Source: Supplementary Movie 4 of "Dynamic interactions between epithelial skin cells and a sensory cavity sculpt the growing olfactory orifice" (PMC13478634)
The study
The authors examine the olfactory orifice, a hole in the embryonic skin above the olfactory placode. Under the skin, placode cells form a rosette whose apical tips line a central cavity. They use live and fixed imaging, laser ablation, drugs and tissue-specific genetic tools to study the hole and cavity after opening.

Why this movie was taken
It belongs to the description of the placode rosette and its cavity. It shows a live Tg(Xla.Tubb:DsRed) embryo; no drug or ablation is mentioned. The transgene labels olfactory placode neurons with DsRed, displayed in green; skin and cavity surface have no marker of their own. Single panel, confocal maximum projection, dorsal view, anterior to the top, lateral to the left. Filmed between 32 and 48 hours post-fertilization, one image every 10 min; the printed clock runs from 0 to 910 min. Some frames in the file are repeats. Arrows added by the authors point to neurons of interest. Scale bar 20 µm.

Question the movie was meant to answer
How do the labelled placode neurons behave, in position and shape, relative to the rosette and its centre over this period?

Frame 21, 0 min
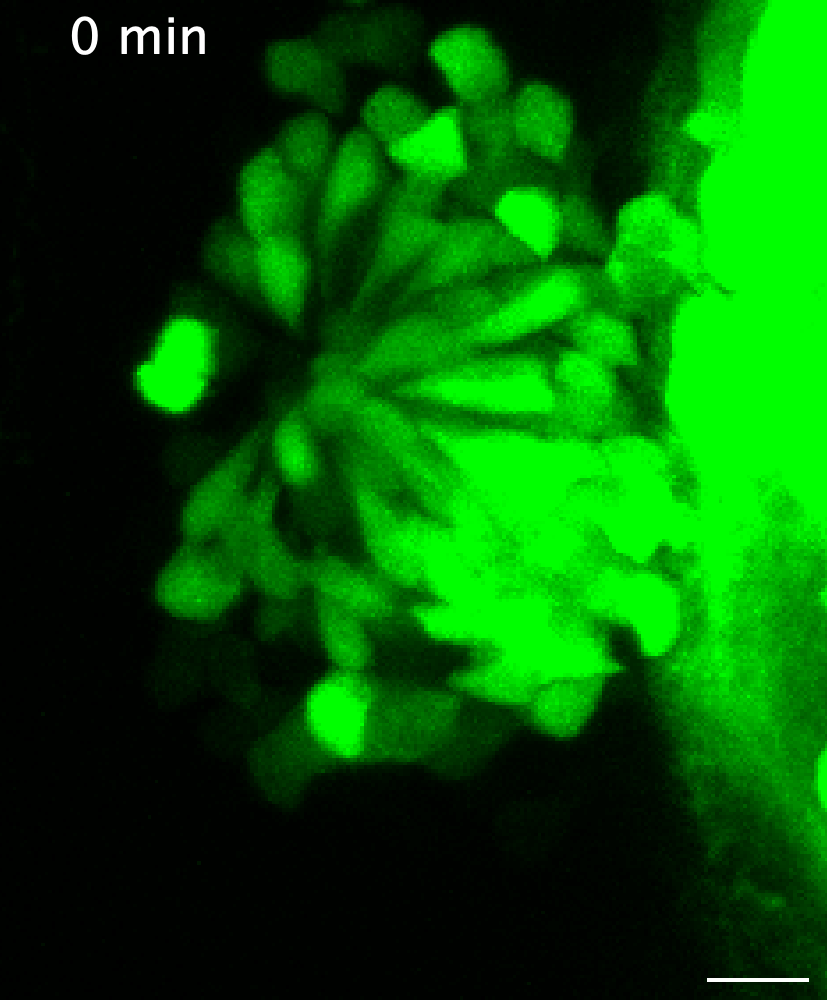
The olfactory placode is the embryonic nose: its sensory neurons each extend a dendrite toward the surface and, from the opposite pole, an axon to the olfactory bulb. In a rosette, the dendrites converge so that their apical tips line a small cavity, where cilia or microvilli can meet odorants entering through the nostril opening in the skin. DsRed, driven by a neuronal tubulin promoter, reports cells already committed to a neuronal fate. Unlabelled progenitors, support cells, skin and the cavity itself are invisible here, so the orifice can only be inferred. The movie asks whether neurons hold their places in this arrangement or move and reshape as the nose matures.

At 32 hpf the rosette is already organized. Many neurons are elongated, with wide cell bodies outside and tapering processes meeting at a shared centre, which lies toward the lateral side of the labelled population. Others at the periphery are rounded, with no clear process to the centre; they may be immature, not yet integrated, or have thin dendrites lost in the projection. Neurons are packed most densely posteromedially, facing the strongly labelled brain, where saturation merges individual cells. Expression varies widely between cells, probably reflecting different maturity or transgene level.

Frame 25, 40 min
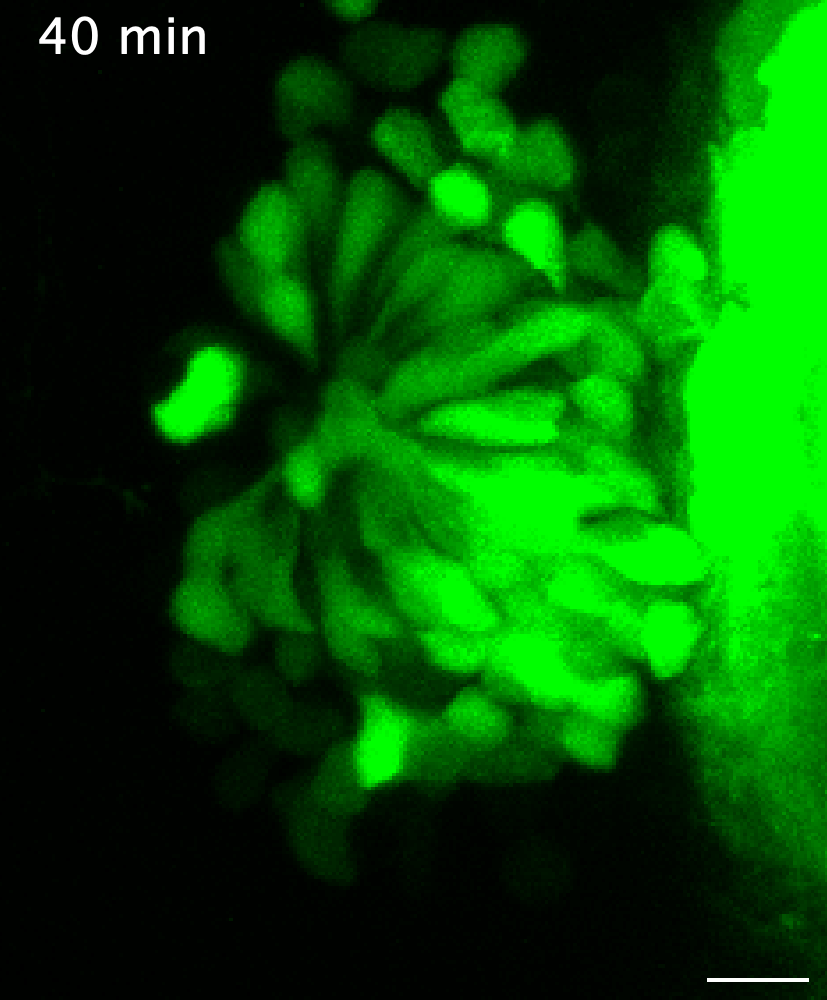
The rosette holds its organization while neurons around its edge rearrange. The elongated anterior neurons keep their order and stay converged on the shared centre as the whole placode shifts slightly, suggesting that apical attachments restrain them. The shared displacement could be tissue growth or embryo drift, so only movement between neighbours is informative.

Anteriorly, one strongly expressing cell slides toward its bright neighbour, closing their projected separation by about 8 µm, mostly in the first 20 min, and changes from wedge-shaped to rounded. The neighbour ends with a short tapered tip pointing away from the centre, so this is not yet a dendrite reaching the cavity. Such deformation fits active motility or squeezing between neighbours. A bright posterior neuron also shifts medially and narrows.

The isolated lateral signal becomes two-lobed, then more continuous; two touching cells or one deforming cell could explain this, and division is not established. More cells become distinguishable posteromedially, perhaps through rearrangement or less saturated overlap.

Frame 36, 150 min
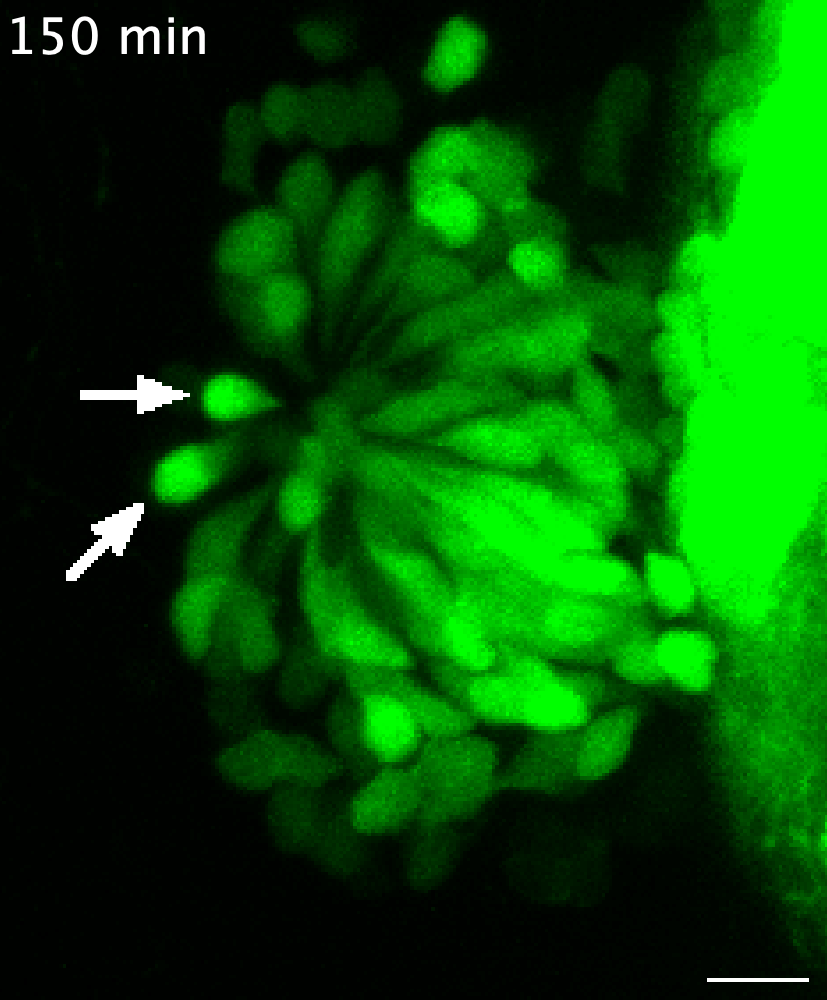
The two lateral neurons are taking on the polarity of rosette members, each building a process aimed at the shared centre. The isolated lateral signal resolves by 60 min into two rounded, touching cells of similar brightness. They could be sisters from a recent division or simply neighbours; without a chromatin or membrane marker, this cannot be settled.

The anterior one changes first: it tapers toward the centre by 80 min, the taper sharpens into a point over the next hour, and its cell body moves several micrometres inward. The posterior one stays rounded longer, then by 130–150 min shows a fainter process toward the centre. Their bodies spread from about 12 to 18 µm apart, and its body gets little closer. These are probably growing dendrites, but apical attachment at the cavity is not shown.

Elsewhere, the established neurons stay converged, while the bright posterior cell rounds up from a wedge, so reshaping at the edge is not always toward elongation.

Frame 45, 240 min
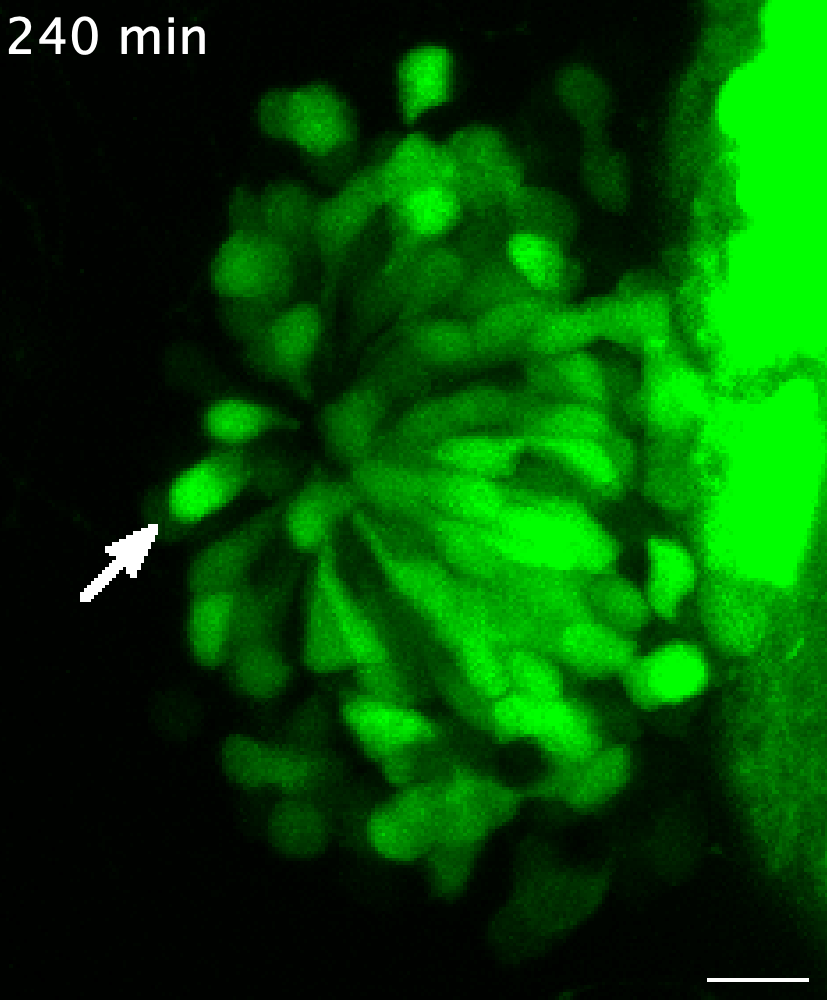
The two lateral neurons keep their inward polarity and continue to differentiate in form, but at different rates. The anterior one narrows its taper into a thin, dendrite-like process that reaches the edge of the dark centre by 210–240 min, while its soma barely moves relative to the drifting rosette. Growth is now mainly in the process, not soma migration. The posterior one builds a broader, fainter arm, distinct at 200 min, and by 240 min its soma has stretched along the same axis. Microtubule-based dendrite extension probably drives both changes, but attachment at the cavity remains unproven.

Peripheral neurons remain plastic. The bright posterior cell, rounded until 160 min, becomes a wedge by 200 min, elongated along the rosette's edge and not toward its centre; squeezing between neighbours could explain this. An outlying anterior neuron gains a short point toward the rosette.

Established neurons stay converged. Labelling bridging the anteromedial placode and brain becomes clearer, perhaps axons or overlapping somata, though a depth shift could also reveal it.

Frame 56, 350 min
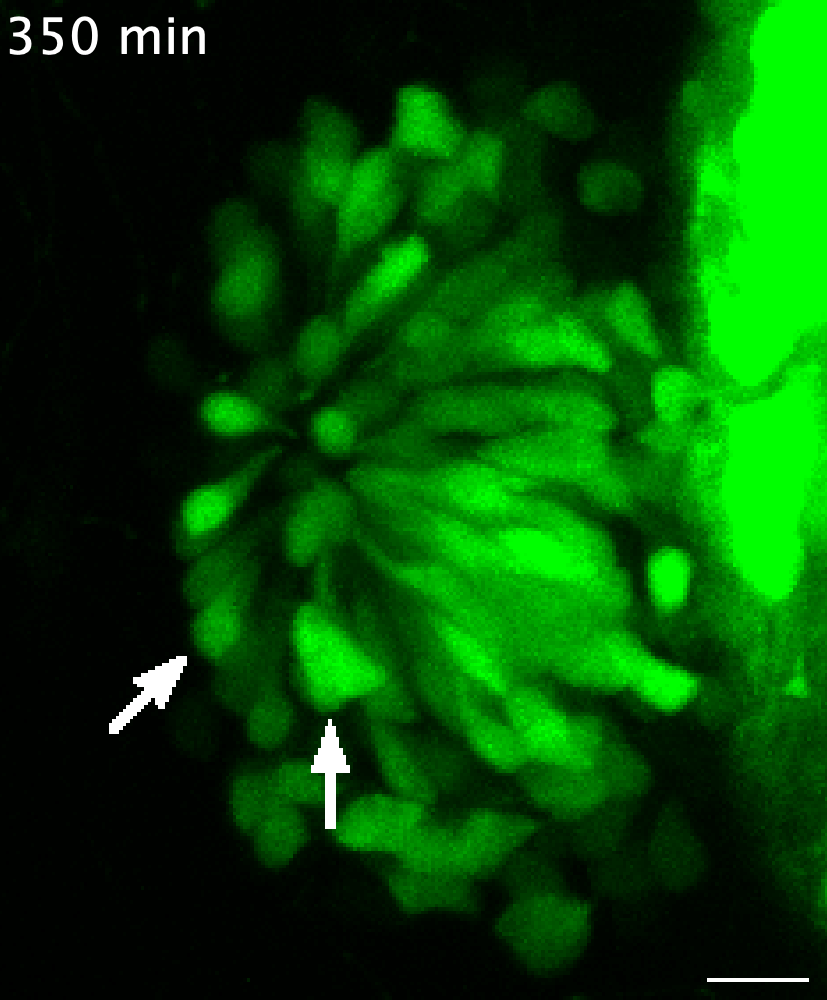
Neurons from the rosette's margin are now joining its radial order, by moving their somata as well as by growing processes. The posterior cell of the lateral pair rounds its soma, then by 330–350 min its broad arm has become a thin process reaching the dark centre, much as its partner did earlier. The next neuron posteriorly also begins to taper inward, less clearly.

The bright posterior wedge leaves the edge, moves about 15 µm anterolaterally and presses against two established neurons by 280–300 min. By 350 min they look like one triangular mass with a thin stalk toward the centre, so the stalk's owner is uncertain. Anteriorly, a bright rounded neuron tapers inward by 280 min and is a radial spindle by 310–330 min, its soma about 10 µm nearer the centre.

Beside that neuron, a separate bright sphere emerges at 250 min, is brightest at 260–270 min, shrinks to a faint ring by 280 min and is gone by 290 min. Loss this fast fits a dying cell, although a quick move out of the imaged depth is possible.

The routes of the surviving neurons fit active insertion between neighbours, probably followed by dendrite anchoring, although apical attachment is unseen. The anteromedial bridge to the brain resolves into separate cells, favouring somata over axons for much of it.

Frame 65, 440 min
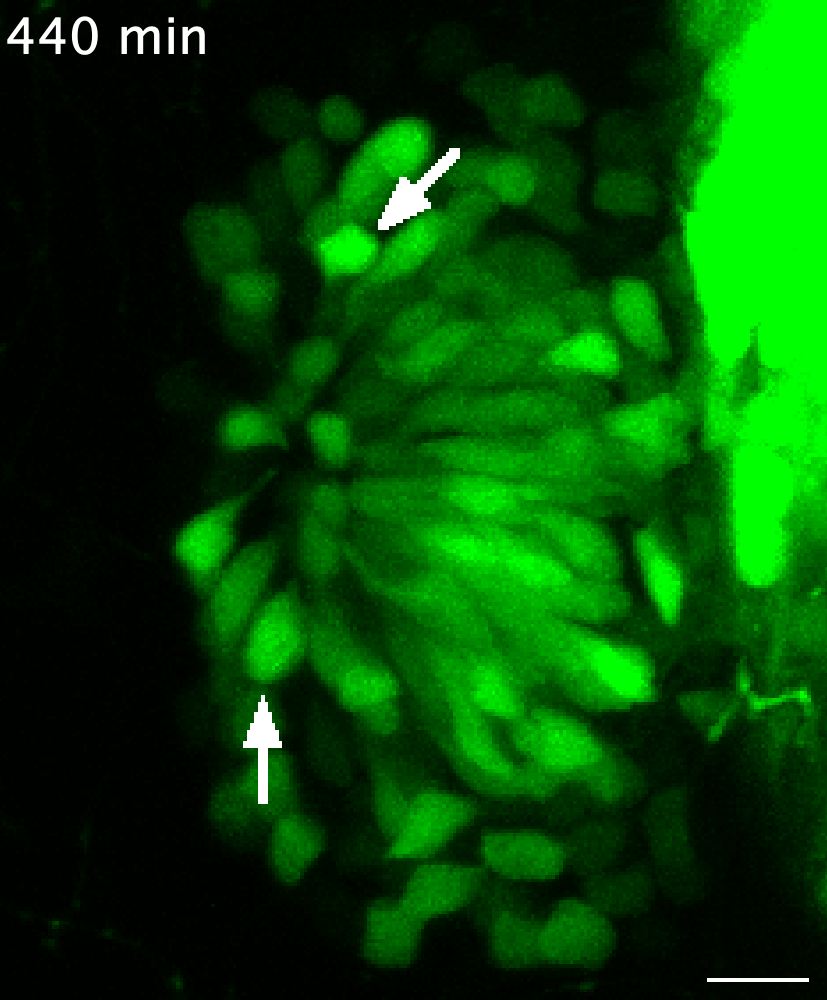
Two bright neurons now move sideways along the rosette's edge, past elongated neighbours, perhaps searching for a place in the radial order. The posterior cell stretches out of the triangular mass by 360–380 min and separates from a dimmer neuron. It slides laterally about 12 µm overall, pausing near 400–420 min with an irregular, then blunter front. By 440 min it is a smooth oval pointing inward beside the third lateral neuron. The dimmer neuron keeps a radial process, so the earlier stalk was probably its own, and the bright cell's first contact was not stable insertion.

Anteriorly, a bright rounded neuron emerges from the outer side of the radial spindle, as a lobe from 360–370 min and a distinct soma by 400 min, then slides about 5 µm laterally. The spindle keeps its place and shape and much of its brightness, so it probably stayed anchored while a second, brighter neuron that had overlapped it came into view. Division or reshaping of one cell is less likely but not excluded.

The third lateral neuron becomes a clear inward-tapering spindle by 380 min and keeps that form, while the lateral pair retain their processes. Anchoring probably separates these stable neurons from the movers. Outside the rosette, near the brain posteromedially, fine neurites come into view by 380 min and look thicker and branched by 440 min.

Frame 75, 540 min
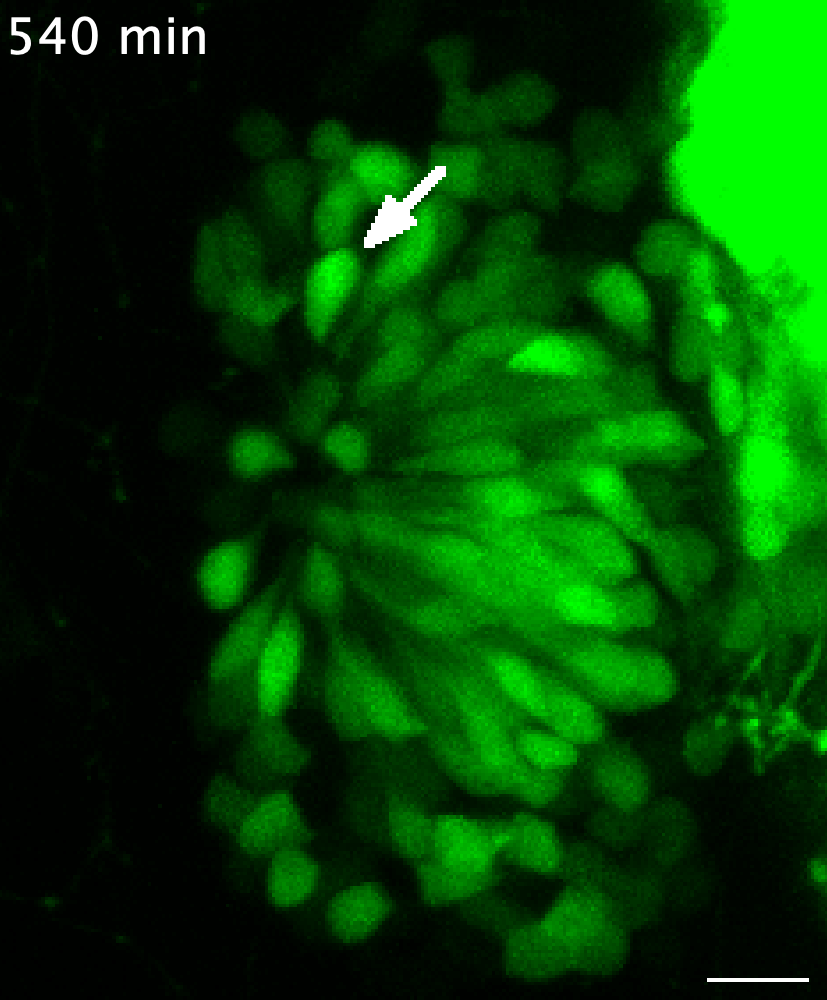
Insertion now succeeds for the posterior traveller and spreads to the medial side of the rosette. The posterior cell stops sliding sideways, sharpens inward by 460 min, then slims into a radial spindle by 490–510 min beside the third lateral neuron and keeps that form. Its edge-wise travel therefore ended in a stable place, probably with its dendrite anchored.

The anterior rounded neuron emerges past an overlapping neighbour and elongates by 490 min. It blunts briefly, then is a teardrop pointing at the centre at 540 min, its soma only a few micrometres closer. It is polarized but not clearly attached.

Medially, a bright wedge at the rosette's edge broadens into a triangle by 470 min, pushes a slender front between neighbours by 510–520 min, and its soma follows, about 15 µm overall. This resembles the leading-process-then-soma migration of other neurons. An irregular neighbour stretches into a radial spindle.

The second lateral neuron's thin process dims as its soma rounds, but it can still be followed toward the centre at 540 min. Its dendrite is therefore probably thinner or deeper, not retracted.

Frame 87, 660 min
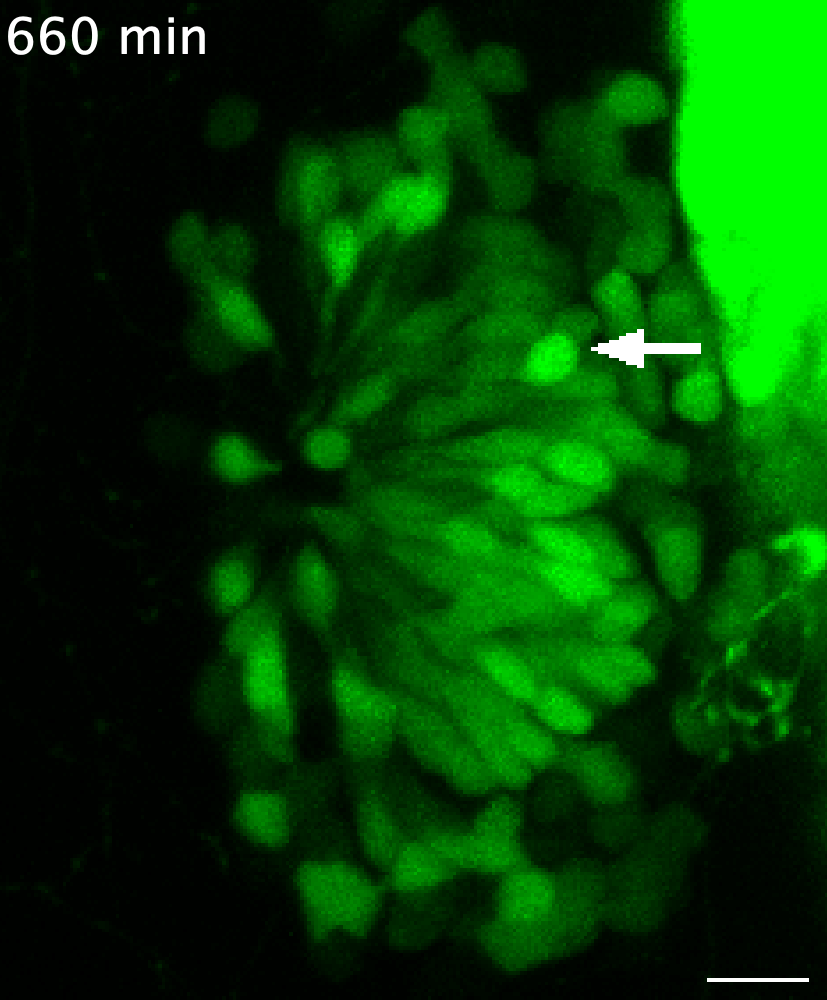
The anterior neuron now gains the long, thin process it lacked, and it does so mainly by backing its soma away from a tip that stays put. Its soma first creeps about 3 µm farther inward, and the teardrop draws out a thin process from 580 min. After 590 min the soma retreats, about 10 µm by 660 min. By 620 min it is rounded on a slender stalk, whose visible tip stays about 20 µm short of the dark centre throughout. Early axons of this placode lengthen in a similar way, as somata move away from tips held at the brain (PMC5561127). A held dendrite tip would explain this, but the attachment is not shown and a finer end could continue unseen.

The medial neuron that pushed between neighbours moves a few micrometres farther in by 580 min, then keeps a rounded soma tapering inward among the spindles, so its insertion holds. A different bright medial neuron, farther anterior, loses polarity instead. It is a flattened wedge until 580 min, irregular by 600–620 min and compact by 640 min, with only slight inward tapering at 660 min and its soma no closer to the centre.

The posterior traveller remains a spindle, supporting stable insertion. The second lateral neuron's thin process disappears from view by 640 min as its soma shrinks and dims, probably through a depth shift. Posteriorly, two rounded neurons come together into an angular mass.

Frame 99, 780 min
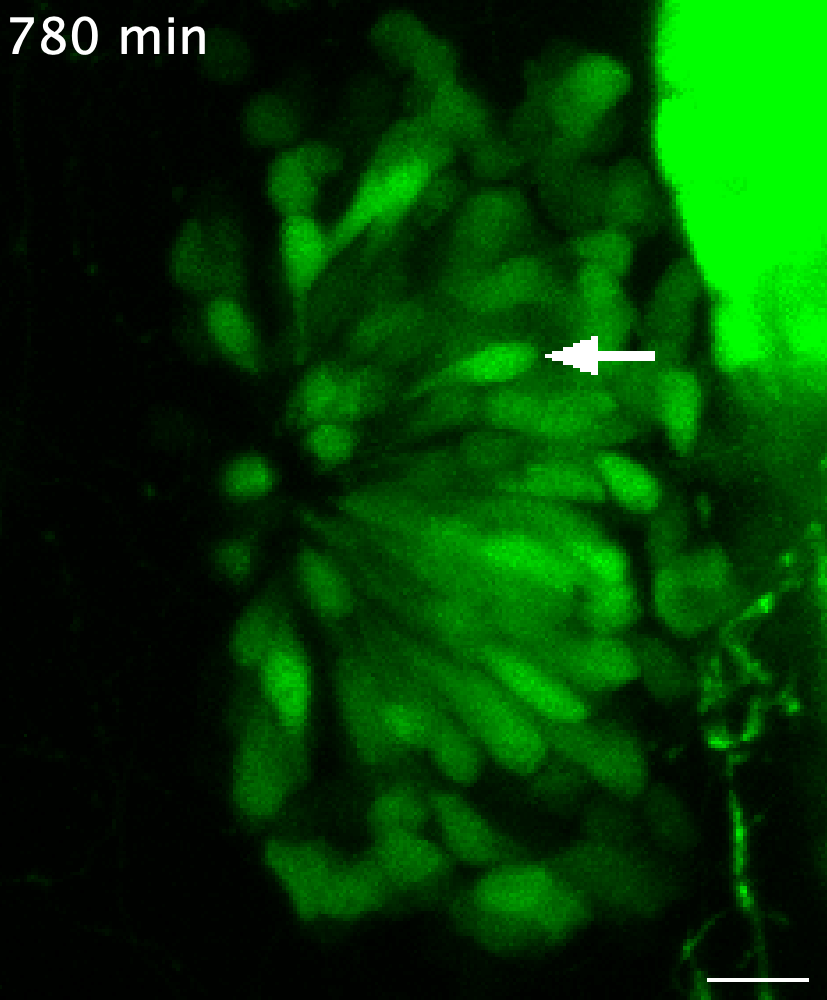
The compact medial neuron now regains its polarity and takes up the radial order, growing a process first and then bringing its soma inward. It stays compact until 680 min, points toward the centre by 700–720 min, and stretches into a slim spindle by 740–760 min. At 780 min a thin process trails inward and fades among its neighbours, well short of the centre. Relative to the rosette, its soma ends about 8 µm closer. Its rounding was therefore temporary; perhaps the cell first had to find a path or establish its apical pole, but anchoring is not shown.

Anteriorly, a bright, overlapping mass resolves by 740 min into a neuron that draws out a long process, its soma remaining outside. The process slants onto its stalked neighbour and does not point straight at the centre, so it may be following that cell or exploring. The neighbour keeps its own process. The first lateral neuron, in contrast, loses its visible tip and rounds by 720 min, through retraction or a depth shift. Beside the dark centre, a short spindle rounds up against a compact bright neuron by 690 min, and by 750 min three somata crowd there.

Outside the rosette, a beaded neurite of unknown origin, seen posteriorly from 720 min, extends to the fibre tangle near the brain.

